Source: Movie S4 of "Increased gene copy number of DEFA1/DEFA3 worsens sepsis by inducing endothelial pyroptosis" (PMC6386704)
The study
Mice lack neutrophil defensins, so the authors made transgenic mice carrying low or high copy numbers of the human genes DEFA1/DEFA3, which encode human neutrophil peptides 1-3. They compare these with wild-type mice in sepsis induced by cecal ligation and puncture (CLP), and look at blood vessels and leukocytes.

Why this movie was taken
It is the wild-type, sham-operated control, filmed 72 h after the sham operation, for matching movies of transgenic and CLP mice. A mesenteric vessel of a living, anaesthetised mouse is imaged by two-photon microscopy. Red is rhodamine 6G, injected intravenously to label leukocytes. The authors count a cell as adherent if it stays still on the inner vessel wall for at least 1 min. Single panel, with a small overview at top right and a time bar at bottom right. 50 frames, about 3.3 s apart; the printed clock runs from 0 to about 2 min 42 s. Scale bar 100 µm.

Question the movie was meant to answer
Do labelled leukocytes move along or stay attached to the vessel wall in this control mouse, and how many?

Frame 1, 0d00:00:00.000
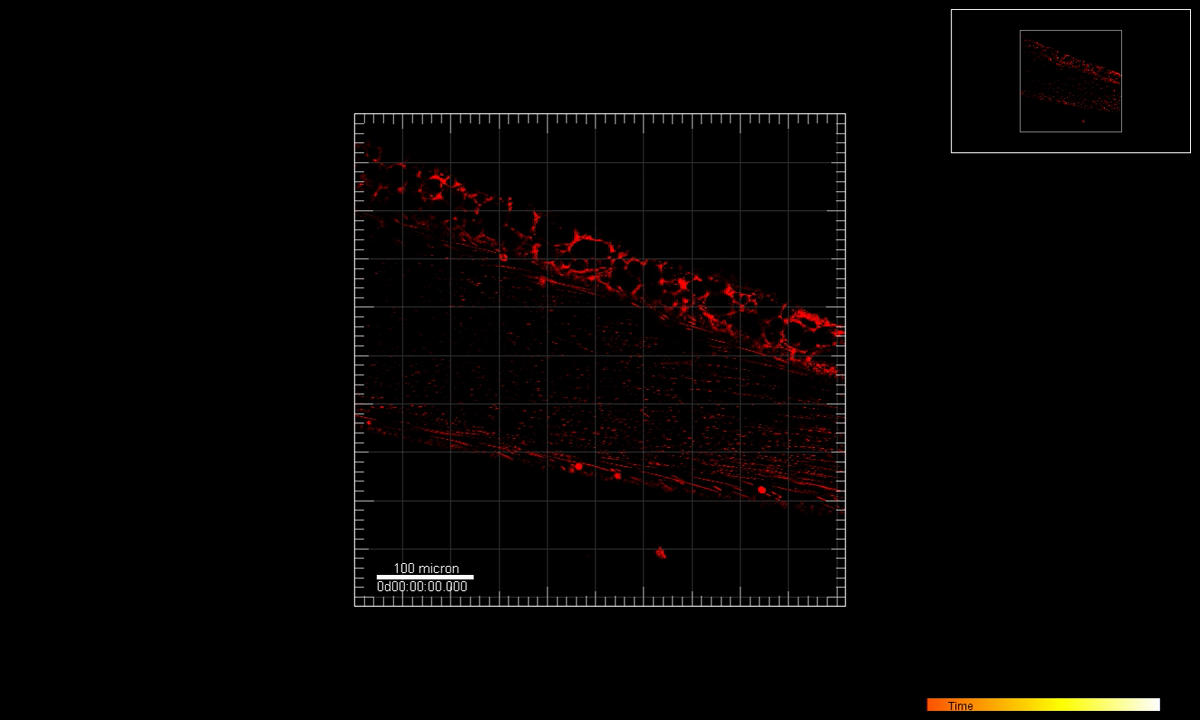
A mesenteric vessel, tapering from roughly 220 to 150 µm across the field, carries blood past its endothelial lining, with fat cells packed along one side. Rhodamine 6G accumulates in mitochondria, so it labels leukocytes but also platelets and tissue cells. That explains the adipocytes, whose thin stained cytoplasm rings unstained lipid droplets. In inflamed venules, selectins let leukocytes tether and roll, and activated integrins then arrest them. Neutrophil defensins might influence these steps, but this wild-type mouse has none in its neutrophils and had only sham surgery, so it provides the baseline for wall contact without human defensins or CLP.

Blood appears to be flowing: the lumen is filled with short, faint dashes, probably platelets and other labelled cells. The dashes follow the scan lines rather than the vessel's axis, as expected for bodies that cross quickly. Longer oblique streaks near the walls fit slower flow there, although some could be wall structure. Three compact, bright bodies, about 6–8 µm across, lie along the wall opposite the fat, with smaller ones on the same wall; their unsmeared shape suggests leukocytes moving slowly or held in place. Two dimmer bodies on the fat side, one ring-like, may be leukocytes too, but stained fat makes them harder to assign. Leukocyte contact therefore looks sparse. One frame cannot separate rolling from adhesion, which requires a minute at the same spot. A stained object outside the wall opposite the fat is probably a tissue cell.

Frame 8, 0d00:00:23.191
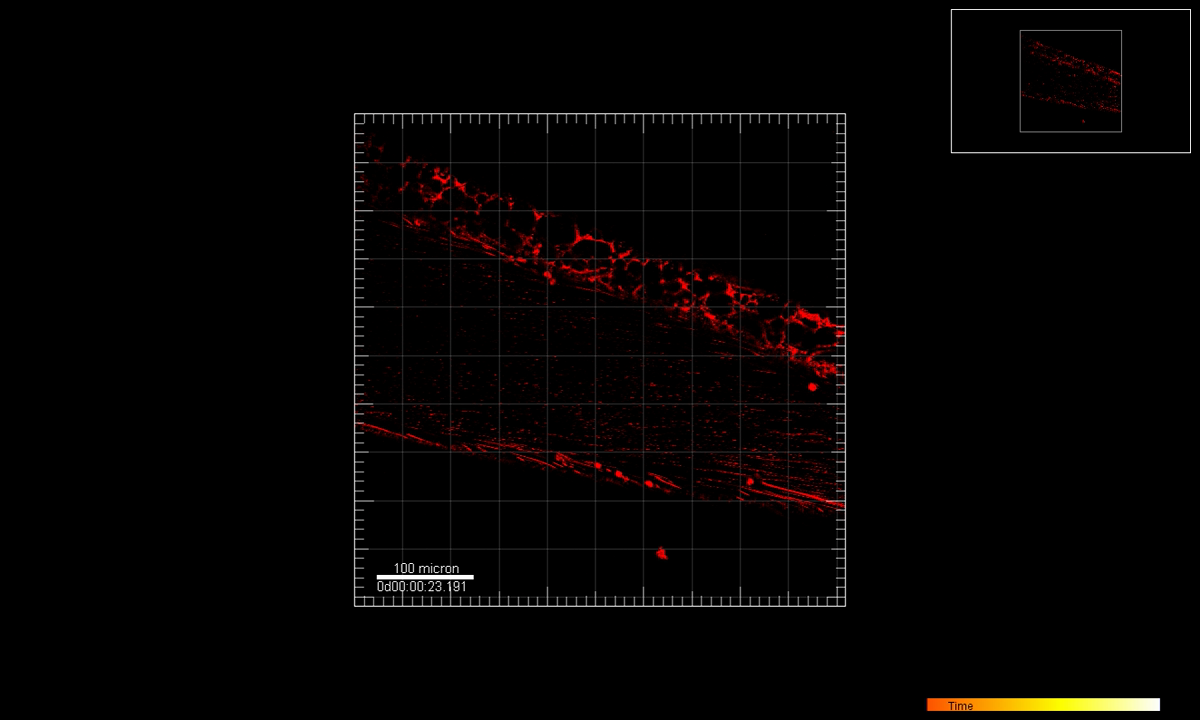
The leukocytes are passing along the endothelium rather than arresting on it. The three bright cells that began along the wall opposite the fat were gone from their places within one 3.3 s interval, while the adipocytes and the cell outside the vessel stayed put, so tissue drift does not explain the loss. None of these cells was adherent.

Other leukocytes have since appeared on both walls. A group of about three beside the fat at 20 s was gone by now. About five cells line the opposite wall, one of them within about 6 µm of a cell seen there 3.3 s ago, which could be a pause or a replacement. One clear cell and a dim pair lie just inside the fat-side wall.

These cells stay round while neighbours near the same walls smear into streaks, so they are probably moving more slowly than the blood around them, as selectin-mediated rolling without firm integrin arrest would predict. Their speed cannot be measured at this sampling: in unstimulated mouse mesenteric veins of similar width, leukocytes rolled at about 60 µm/s (PMC3919751), or 200 µm between images. In mouse cremaster muscle, surgical exteriorisation alone brings P-selectin to the endothelial surface (PMC4396399), which might explain rolling in a sham mouse.

The near-wall streaks also change from frame to frame, so most are probably moving blood cells or platelets rather than wall structure.

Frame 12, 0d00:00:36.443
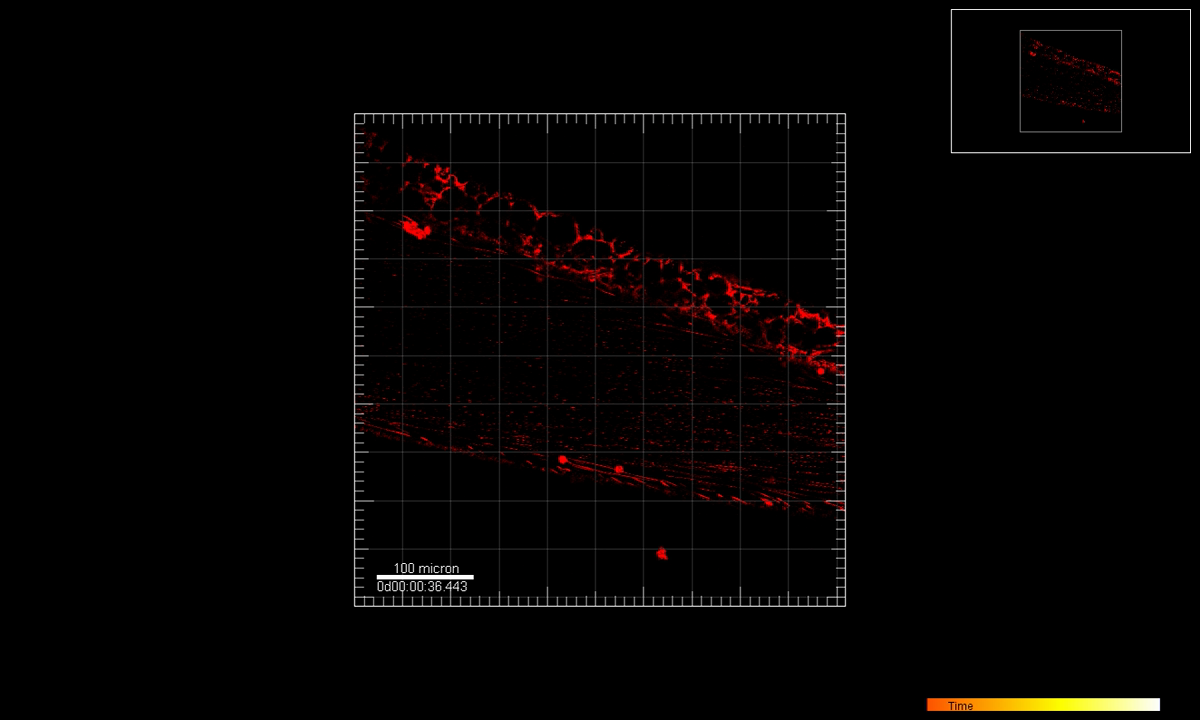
Leukocytes keep moving past the endothelium without a lasting arrest, now sometimes in groups. The line of cells opposite the fat broke up within one 3.3 s interval. One of the two round cells now there sits within about 10 µm of cells seen at 23 and 26 s, but that stretch of wall was empty at 30 s, so this is probably a new visitor rather than adhesion.

About five cell-sized bodies, some round and some elongated, bunched on this wall at 33 s, and the bunch was gone 3.3 s later. A larger, lobed mass, roughly 30 µm long, has just appeared on the fat-side wall. It is probably a cluster of leukocytes, perhaps held together by platelets or by L-selectin binding PSGL-1 on neighbouring cells. In other work, wild-type neutrophils rolled mostly singly, whereas mice with a longer-lived L-selectin bond had unstable rolling clusters (PMC5437312), so cells arriving together by chance remain possible here. Counts are tentative, since a moving cell may be recorded more than once if each image combines several depths. Whether this mass sticks or moves on cannot be judged from one frame.

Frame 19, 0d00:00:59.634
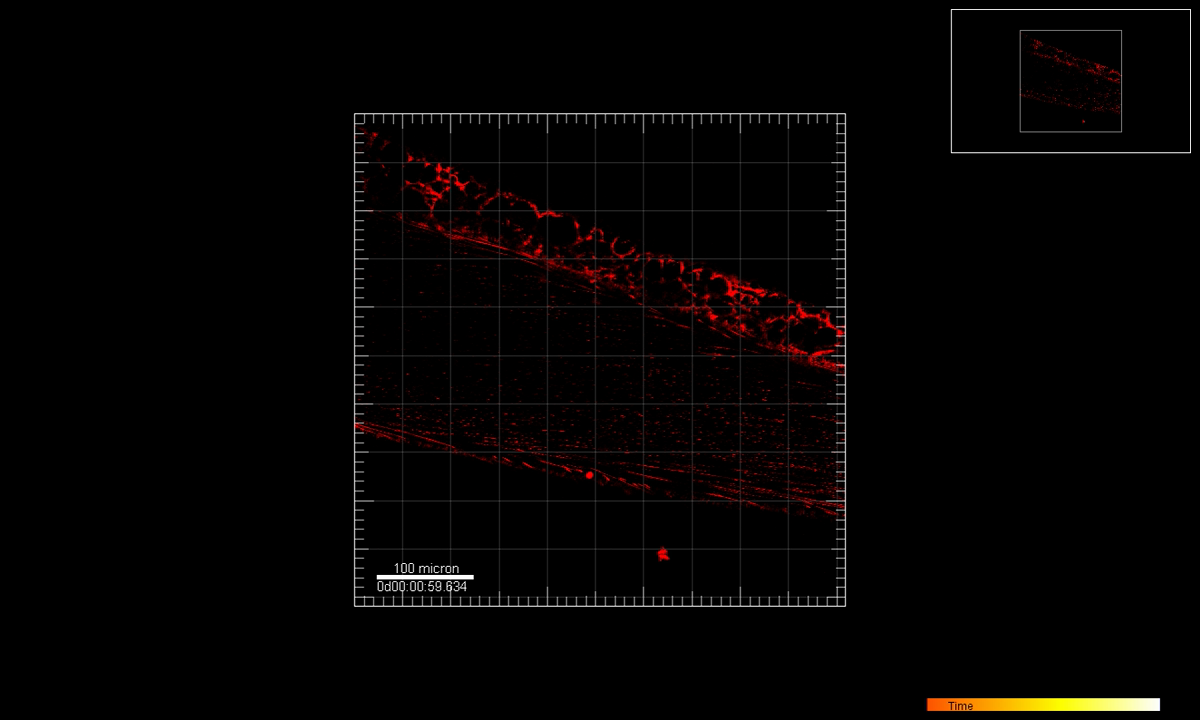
The leukocyte mass on the fat-side wall did not stick. It had left its place within 3.3 s, when smaller bright groups lay about 100 and 150 µm further along that wall, and more small groups lay beyond the first of these 3.3 s later. If these are its fragments, they covered about 30–45 µm/s. That is possible for rolling, since unstimulated mouse mesenteric veins show about 60 µm/s (PMC3919751), but nothing links the groups except their order. The mass may have been a loose group whose members separated as selectin bonds formed and broke at different rates; separate cells passing through could look the same.

After that burst, wall traffic thinned. Isolated cells still appeared on both walls, but each vacated its spot by the next available image. Now one clear round cell remains, opposite the fat; that spot was empty 3.3 s ago, so it has just arrived. Nearly a minute in, no leukocyte has shown lasting arrest. The lull probably reflects uneven delivery of cells, though the fat's outlines have altered slightly, so a small focus shift could hide some.

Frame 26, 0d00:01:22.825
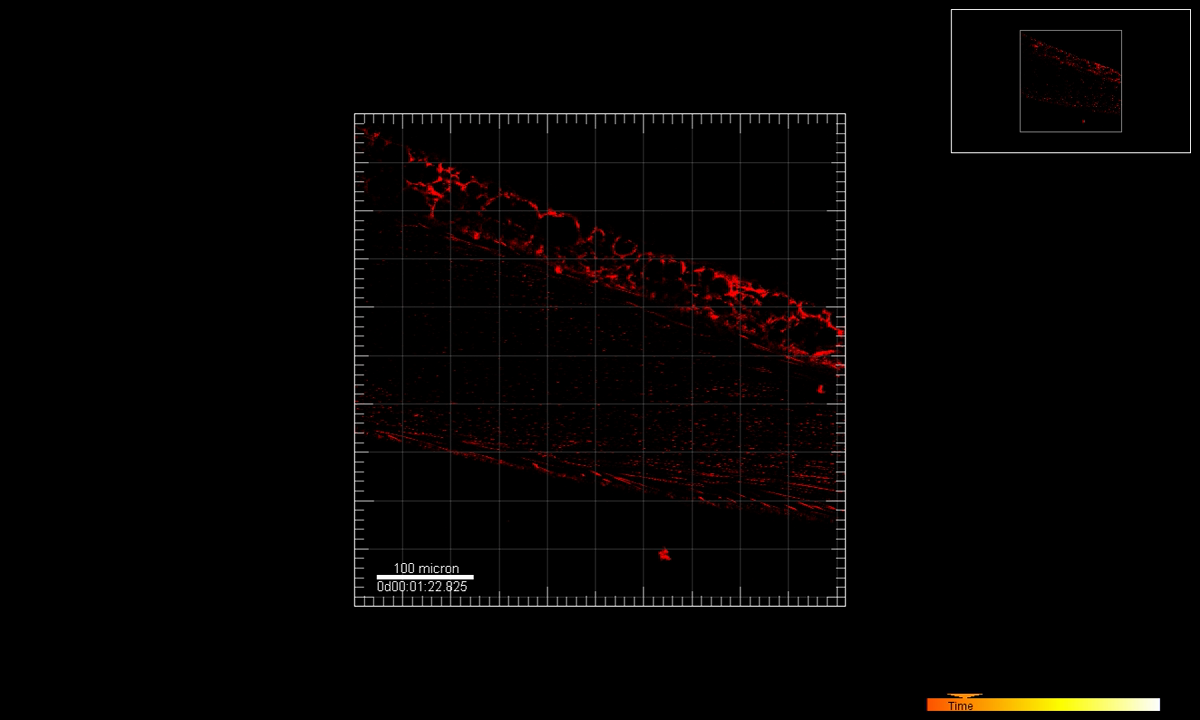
Leukocytes keep passing along the walls, mostly the fat-side endothelium, and wall traffic has picked up again after the lull. At 1 min 3 s, a bright round body and an elongated one lay together opposite the fat and were gone 3.3 s later. At 1 min 13 s, about five cells lay on or near the fat-side wall and two larger spots lay opposite, one perhaps a small cluster. Cells can be paired between successive images at tens of micrometres apart, but as many pairs run one way along the vessel as the other, so they reveal neither speed nor direction. A cell rolling steadily at 20–30 µm/s should reappear in several images along the field, and no such trail stands out. Faster rolling or intermittent contact is therefore more likely.

One fat-side cell seems to pause: a round body sits within a few micrometres of the same spot at 1 min 13 s and 1 min 16 s, then is gone 3.3 s later. This could be a brief tether or a second cell arriving there, but it is far short of a minute's adhesion.

Now one cell remains clear beside the fat. Another small body, nearly 30 µm into the lumen, may be travelling free or rolling on the curved wall at another depth. The record now exceeds a minute, and no leukocyte has met the adhesion criterion.

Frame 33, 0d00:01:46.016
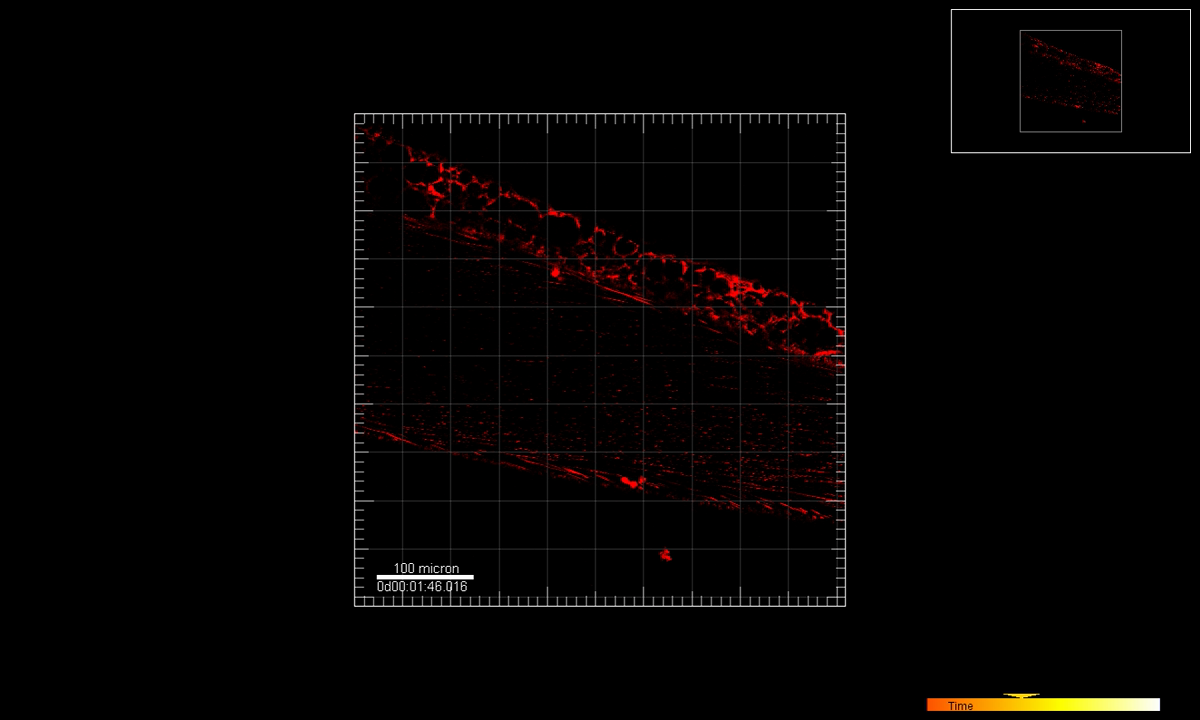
Leukocytes are still contacting both walls, and one spot on the fat side has stayed occupied for two successive images. A round cell appeared there at 1 min 43 s, and one now lies within about 8 µm of that position. More or longer-lived selectin bonds could brake a rolling cell like this, although a second cell reaching the same spot would look alike. The cell in the previous frame lay within about 5 µm of here, but the site then emptied, so it is a different visit. A patch of endothelium richer in P-selectin could favour such pauses, but coincidence is equally possible. Another fat-side site also held a body at nearly the same place at 1 min 33 s and 1 min 36 s.

On the opposite wall, a pair of touching cells had gone by 1 min 43 s. A cluster of about three, some 25 µm long, now lies almost at the same place. It is probably a fresh arrival, again suggesting cells can arrive close together. No cell has yet met the one-minute adhesion criterion.

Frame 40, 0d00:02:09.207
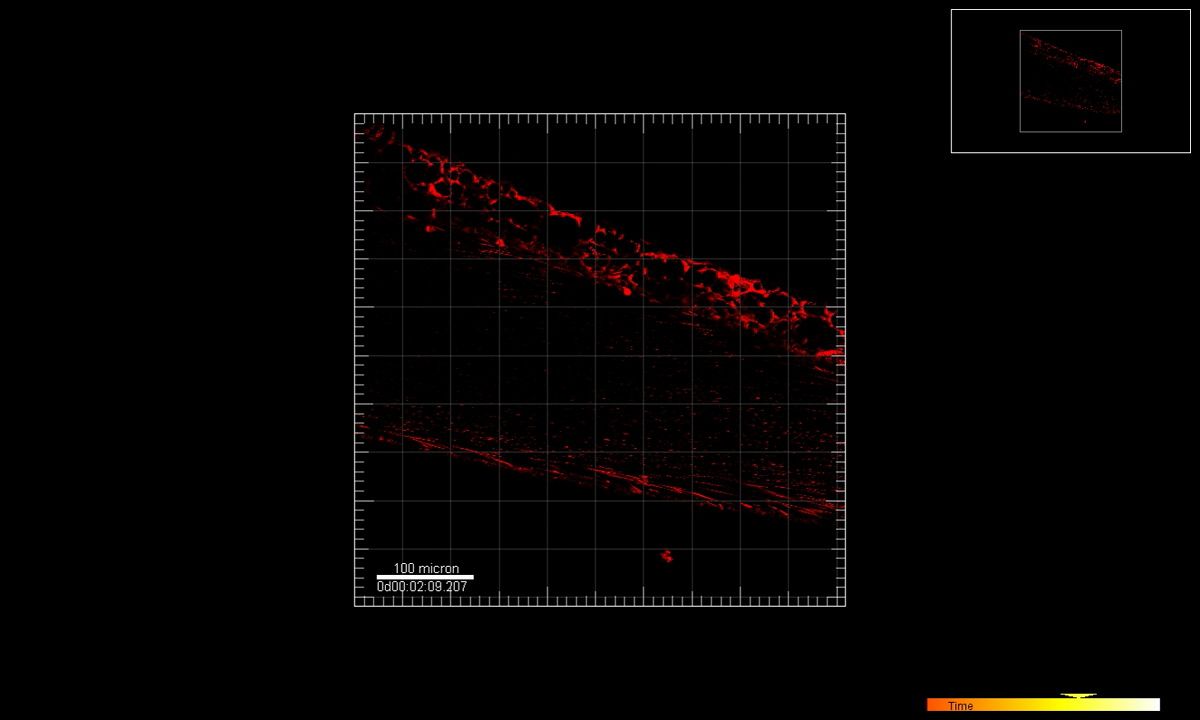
Leukocytes are still visiting the endothelium, and stays along the walls remain short. At the occupied fat-side site, a smaller, dimmer body still lay within a few micrometres at 1 min 49 s and was gone at 1 min 53 s. If it was the same cell slipping out of focus, it held for about 7 s; a fragment or another cell is equally possible. The opposite-wall cluster had gone by 1 min 49 s, so neither arrested.

The opposite wall then carried new cells in every image from 1 min 53 s to 2 min 6 s, including a touching pair at 1 min 56 s. Around 2 min 3 s, two cells appeared on the fat side and a small group on the opposite wall. That group had a close counterpart, within about 5 µm, one interval later and then vanished. Brief slowing by selectin bonds without integrins locking the cells would look like this, as would replacement.

A fat-side cell now lies about 7 µm from where one lay 3.3 s ago, either a slow cell or a replacement. At 2 min 6 s, a cell also revisited the earlier occupied site, modestly supporting a preferred place on this wall.

With about 33 s left, newly arriving cells cannot meet the one-minute criterion within this record.

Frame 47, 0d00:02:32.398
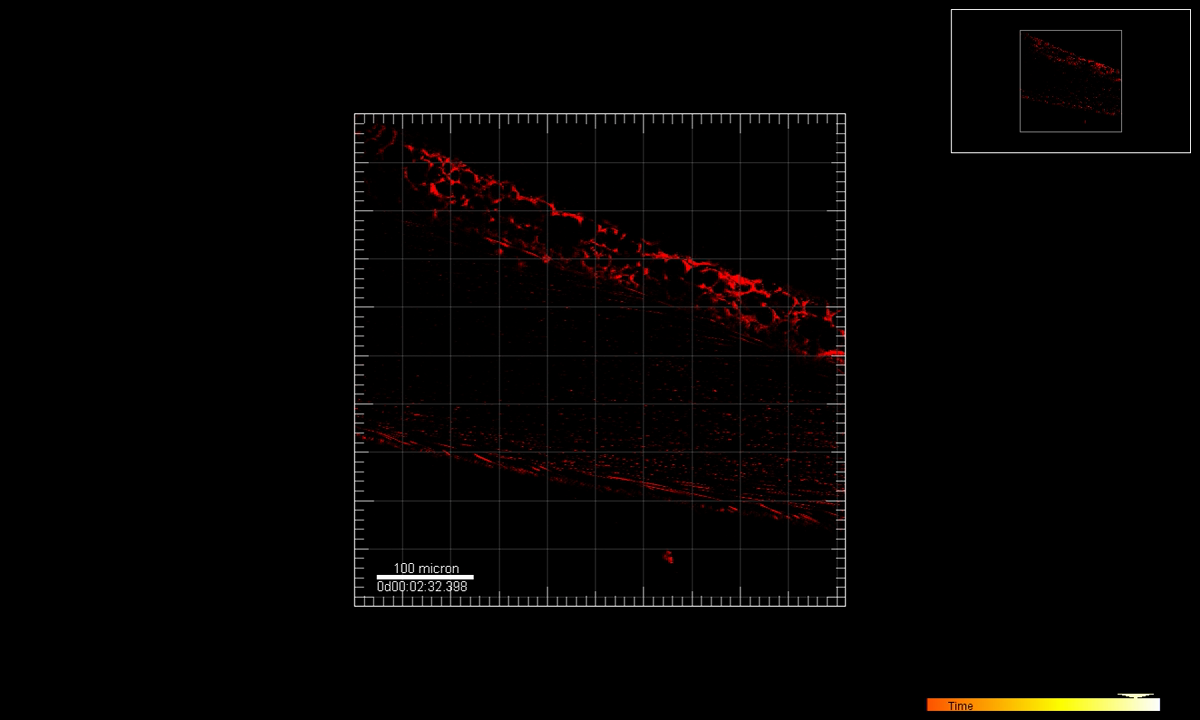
Leukocytes continue to touch and leave both walls, and one stretch of fat-side endothelium was occupied repeatedly. The cell there at 2 min 9 s has a counterpart about 8 µm on at 2 min 12 s, continuing the step seen from 2 min 6 s. One cell creeping at about 2 µm/s would fit. At 2 min 16 s, however, only a dimmer body lay there, nearly 20 µm back the other way. A bright one returned close to the former place at 2 min 19 s, and the stretch was clear at 2 min 22 s. This back-and-forth fits successive visitors at least as well as one held cell. Repeat visits could reflect locally denser P-selectin or slower flow, although cells following similar paths could look the same.

The interval's largest burst came at 2 min 22 s. A bright cluster and two further cells lay on the opposite wall, and an elongated group with a second cell lay beside the fat; all had left 3.3 s later. Two elongated bodies at 2 min 29 s were also brief and may be moving leukocytes stretched by the scan.

Now only a few dim, small bodies beside the fat resemble wall-associated cells, so contact has thinned again. No leukocyte has stayed put for a minute, and none now present can do so before the record ends. This baseline vessel shows transient contact, possibly rolling, without detectable firm adhesion.

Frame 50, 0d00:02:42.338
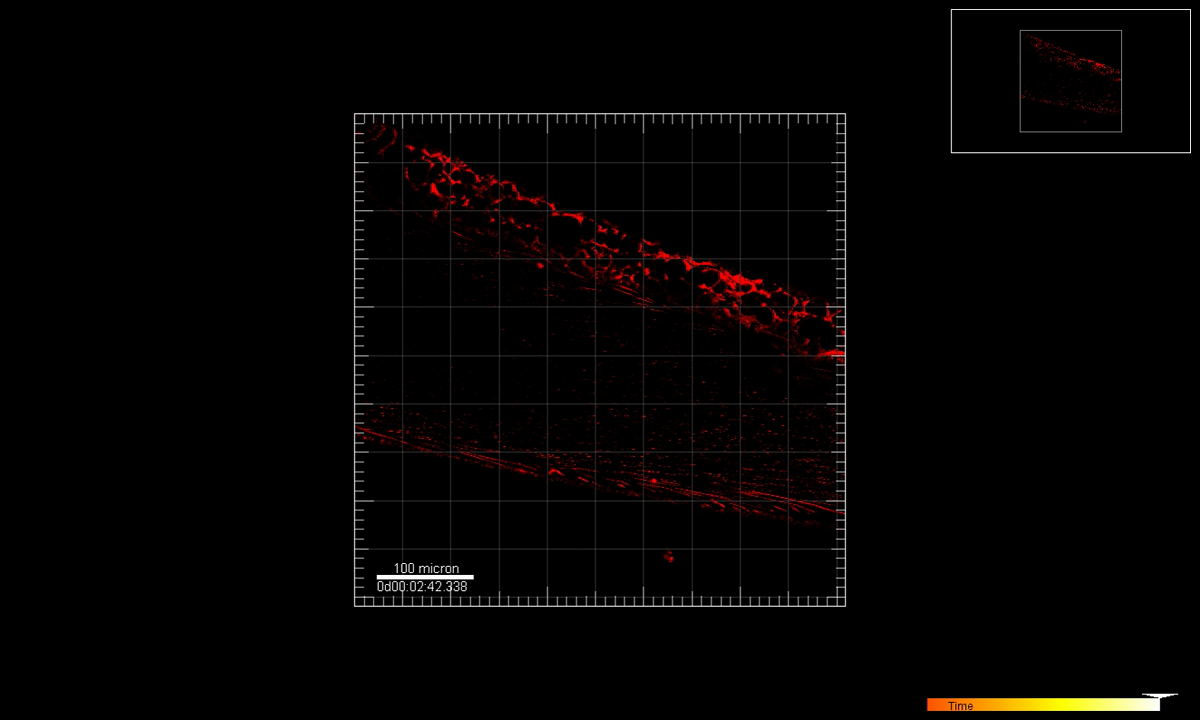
Leukocytes are still making brief contact with the endothelium as the record ends, and none has adhered by the one-minute criterion. The dim bodies beside the fat were gone by 2 min 36 s. For two images the walls carried mainly streaks and elongated bodies, probably moving cells and platelets, with few clear round cells. Three compact bodies have now appeared: one round cell on the fat side, and a round cell and a more irregular body near the opposite wall. The fat-side cell lies about 10 µm from where one of the dim bodies was, but that stretch was empty in between, so it is probably a new arrival.

Over 2 min 42 s, the visible adherent count in this field is therefore zero, though a cell lying against the stained fat could be masked. The total of passing cells stays uncertain at 3.3 s sampling. This fits selectin-mediated rolling without integrin arrest, but neither molecule is labelled, and some cells may simply be travelling near the wall. One vessel cannot show how human defensins or CLP would change this.

